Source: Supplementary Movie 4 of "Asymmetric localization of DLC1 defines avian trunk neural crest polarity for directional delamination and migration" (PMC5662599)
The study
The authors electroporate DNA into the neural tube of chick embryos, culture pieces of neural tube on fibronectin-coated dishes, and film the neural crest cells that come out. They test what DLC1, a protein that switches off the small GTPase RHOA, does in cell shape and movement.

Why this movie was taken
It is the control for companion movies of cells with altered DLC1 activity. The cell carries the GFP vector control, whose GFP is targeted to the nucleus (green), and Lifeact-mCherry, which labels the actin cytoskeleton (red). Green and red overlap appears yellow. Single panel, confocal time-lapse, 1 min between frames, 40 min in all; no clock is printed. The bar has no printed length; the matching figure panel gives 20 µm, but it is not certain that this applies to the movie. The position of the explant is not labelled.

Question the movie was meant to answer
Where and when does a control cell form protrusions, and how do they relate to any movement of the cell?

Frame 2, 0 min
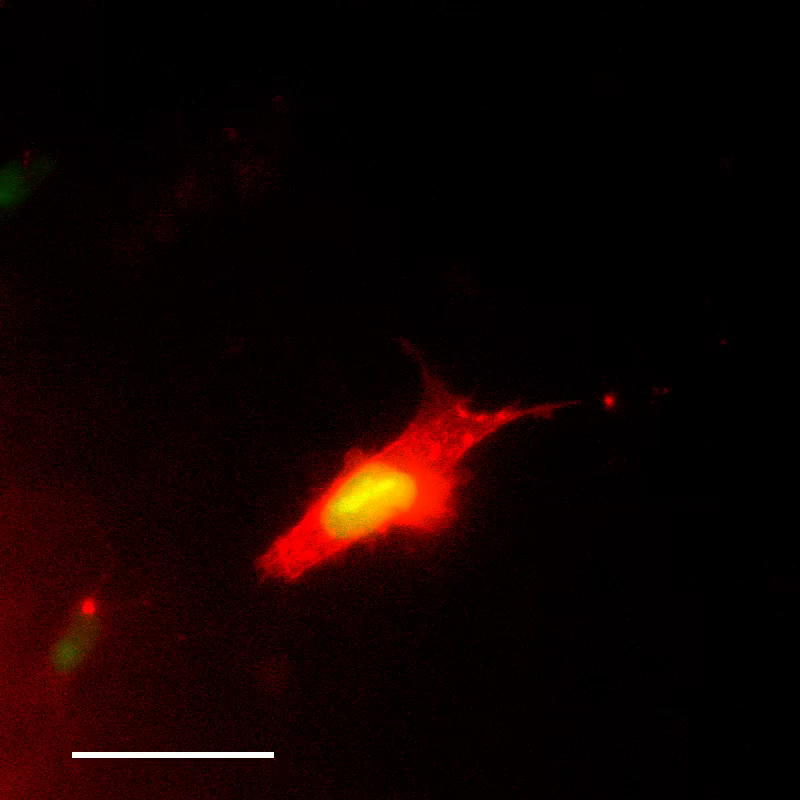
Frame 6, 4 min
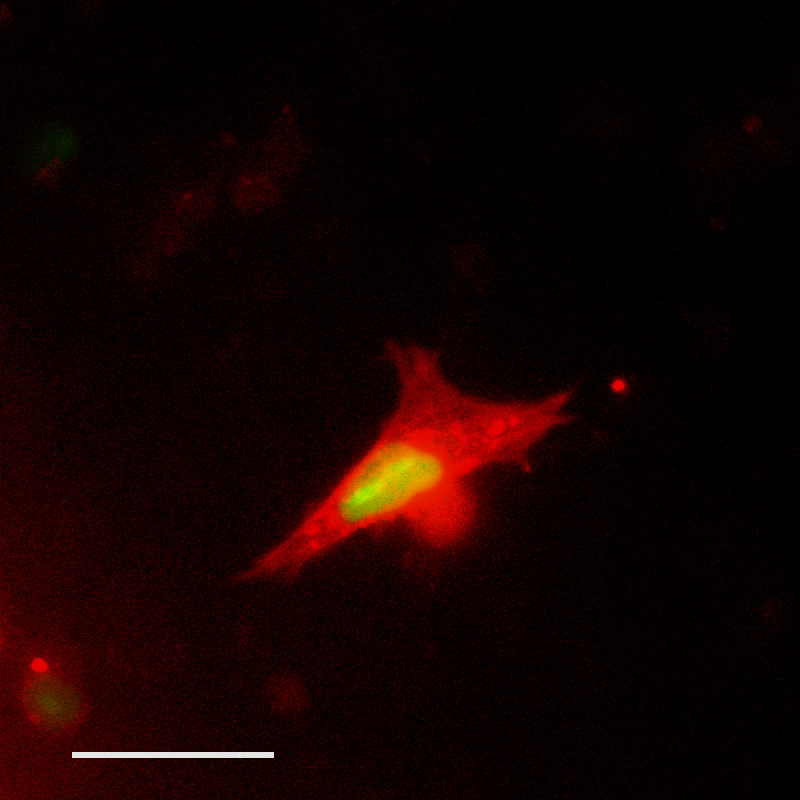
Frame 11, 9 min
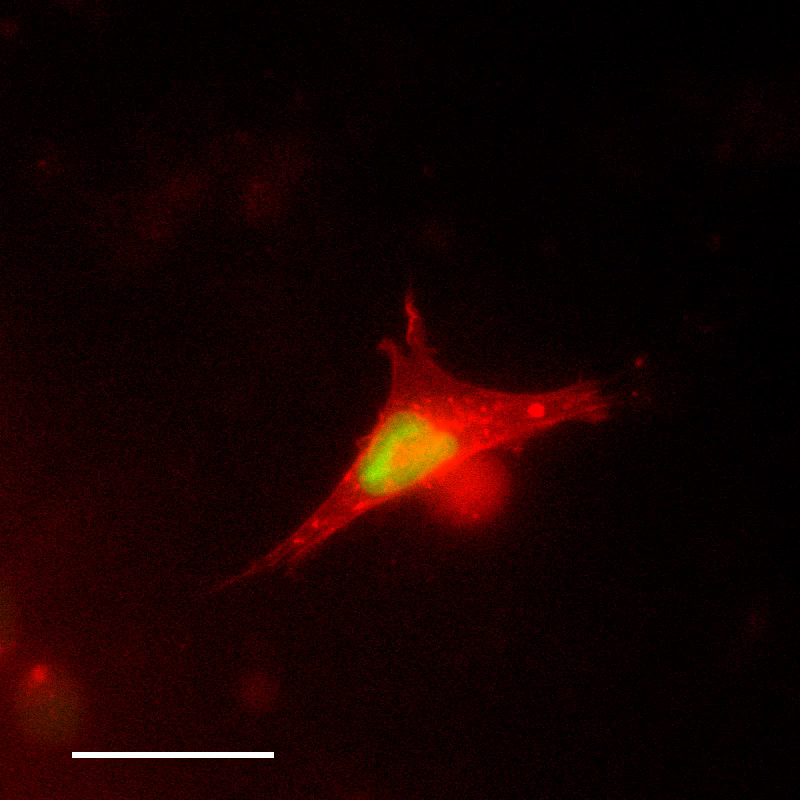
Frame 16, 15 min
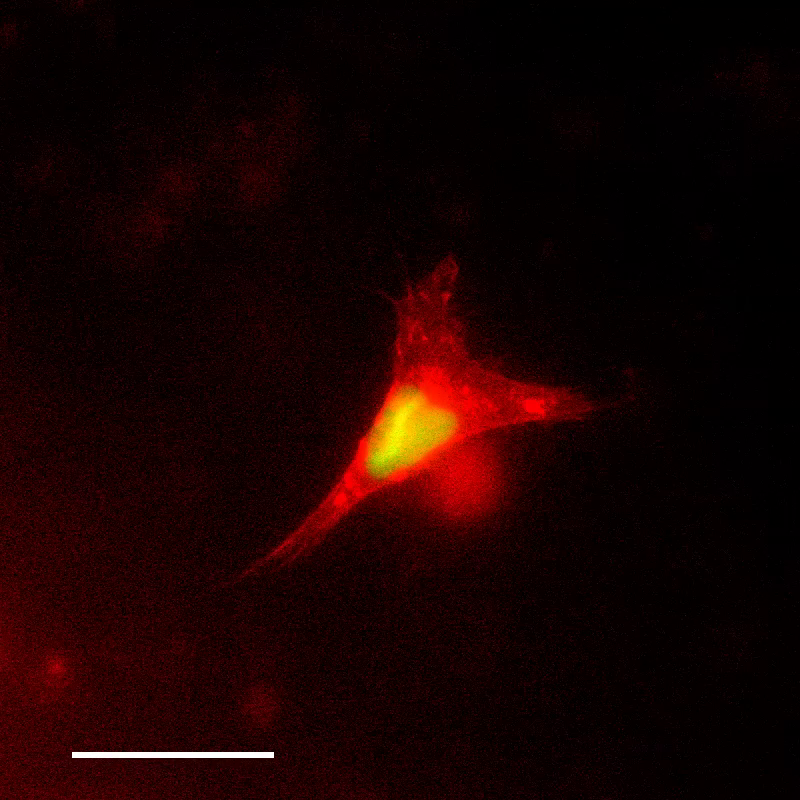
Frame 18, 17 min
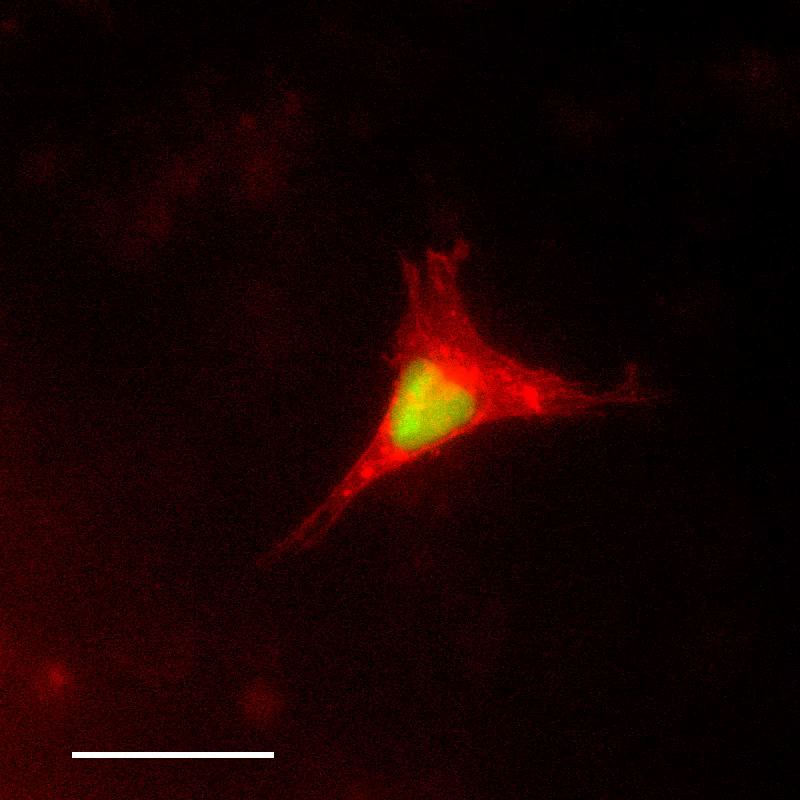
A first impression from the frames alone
A large Lifeact-positive, GFP-negative sphere rounds up from the flank, is left behind, and vanishes within one frame as the body surges. Frames: the bulge is continuous with the flank at 0 min and becomes a smooth sphere by about 3-4 min. It is close to nuclear size, blurred and without nuclear GFP. It lags the nucleus from about 14 min and is gone between 16 and 17 min, with no matching swelling of the cell. The nuclear advance and tail withdrawal fall in about the same 2 min. Known: blebs usually retract within a minute or two, so a roughly 16 min life is unusual; cells can shed cytoplasmic fragments, and neural crest cells in other systems can engulf dead-cell debris. Inference: it could be a shed cytoplasmic fragment, a carried corpse, or a raised lobe leaving focus. If it was shed, losing this load or tether may have helped the surge.

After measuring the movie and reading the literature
Migrating neural crest cell loses a large ball
In one filmed chick neural crest cell, a smooth ball with no nuclear marker sits at its side for about 13 minutes and then disappears within one minute, just after the cell body has begun a fast forward jump; where the ball went is not known.

What cannot be tested comes first: no z-stack, membrane dye or volume dye exists, so the ball's origin, neck and fate are inferred. This is 1 event in 1 cell, absent from the 2 other Lifeact movies.

The event itself is real. Early in the movie the flank bulges on the side away from the upper branch. By 2-3 min it is a smooth ball nearly as wide as the nucleus, without nuclear GFP. It rides with the cell for about ten minutes, then stalls while the body moves on. It blurs while the cell sharpens, and the cell's sharp edge passes unbroken across it. I infer that it sat above the dish.

Between frames 17 and 18 its signal drops by 85%. Static debris keeps its contrast and place, which rules out a focus or stage jump. The same detector finds no other loss of this size in three Lifeact movies. The ball had already faded relative to the cell, from 0.255 to 0.166 over frames 9-17, so it was not wholly stable beforehand.

Did the cell take it back? Full return should raise the rest of the cell by about 14%. The raw signal fell by 6%, and fell below trend too, but after correcting for display changes with static debris the test is inconclusive (1.2 SD). No new ball or haze appears nearby, although an inserted disc of equal signal would be seen. I put severing or bursting at 55%, return at 22% and a carried foreign body at 15%.

The proposed cause is not supported. The two largest nuclear steps of 38 are at frames 17 and 18, and the first comes while the ball is still present; the tail was already withdrawing. A 12.3 px step at frame 6 also occurred with the ball in place. Retraction pulling away from a stalled ball fits at least as well, but one event cannot show cause.

Fig. 4a shows this cell, with the ball visible at 10 min and absent at 20 min, unmarked. The text reports blebbing only for DN-DLC1 cells. The nearest paper I opened describes motile human and mouse cells leaving nucleus-free bodies of this size at a retraction (PMC11906356); those stay on the substrate and keep blebbing. Chick cranial neural crest leaves far smaller migrasomes (PMC9270958). What remains new is one possible, unrepeated example in a trunk neural crest cell.

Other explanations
1. Lobe drawn back into the cell in under 1 min: about 22%. For: blebs normally retract; ball/rest declines over frames 9-17; the normalised test does not exclude it. Against: raw step is down, not up 14%; the ball stayed behind as the cell left.
2. Foreign body (rounded GFP-negative dying cell or debris) carried, then dropped: about 15%. For: other red balls lie in the dish, such as a steady round one in movie 6; continuity in frames 2-3 is unproven. Against: brightness like the cell's and a smooth emergence from the flank.
3. Raised lobe still attached but out of range: about 5%. For: growing blur, out of focus. Against: blur grew slowly, loss was sudden, static debris shows no focus change.
4. Engulfment by the cell: about 2%; no red body appears in or over it.
5. Splice, focus jump or encoding artefact: about 1%.

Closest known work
Nearest, PMC11906356 (opened): blebbisomes, nucleus-free bodies of 5-20 µm left by motile human and mouse cells in one retraction event, released when a nanotube is cut; myosin IIB needed. Same: size, no nucleus, left behind. Differs: theirs stay on the substrate, keep blebbing and do not arise from a bleb; this one is smooth, out of focus and vanishes. It also describes large oncosomes (1-10 µm), round, believed to come from blebs.
PMC9270958 (opened): chick cranial neural crest cells leave exosomes and migrasomes (0.3-2 µm). Same: cultured chick neural crest. Differs: much smaller, on retraction fibres.
PMC8296657 (review, opened): zebrafish neural crest cells round up and bleb before becoming protrusive. Same: blebs during emigration. Differs: no large body lost in the passages read.
PMC2409918 (not opened): lymphoma cells shed large cytoplasmic fragments; known from abstract only.
PMC6391022 (not opened): bleb inflation in zebrafish germ cells; abstract only.
Left as new: if shed, one example of loss of a ball this large by a cultured chick trunk neural crest cell.

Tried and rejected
Circle fit: unstable in several frames, so only broad ranges are used. Frame 18 disc fit: fails because no ball is left. Early background registration: disturbed by moving debris, so the static blob was used. Normalising to static debris: gain is noisy (step SD 21.7%), and the return test became inconclusive; kept as evidence against my reading. Loss detector on 3 Lifeact movies: 8888 px at main frame 18; next largest true-frame losses 2512 px (movie 5) and 1567 px (movie 6); frame 2 hits are title changes. Search for a displaced ball: two small dim patches, neither ball-like. My first claim that ball brightness held constant was withdrawn after a check.

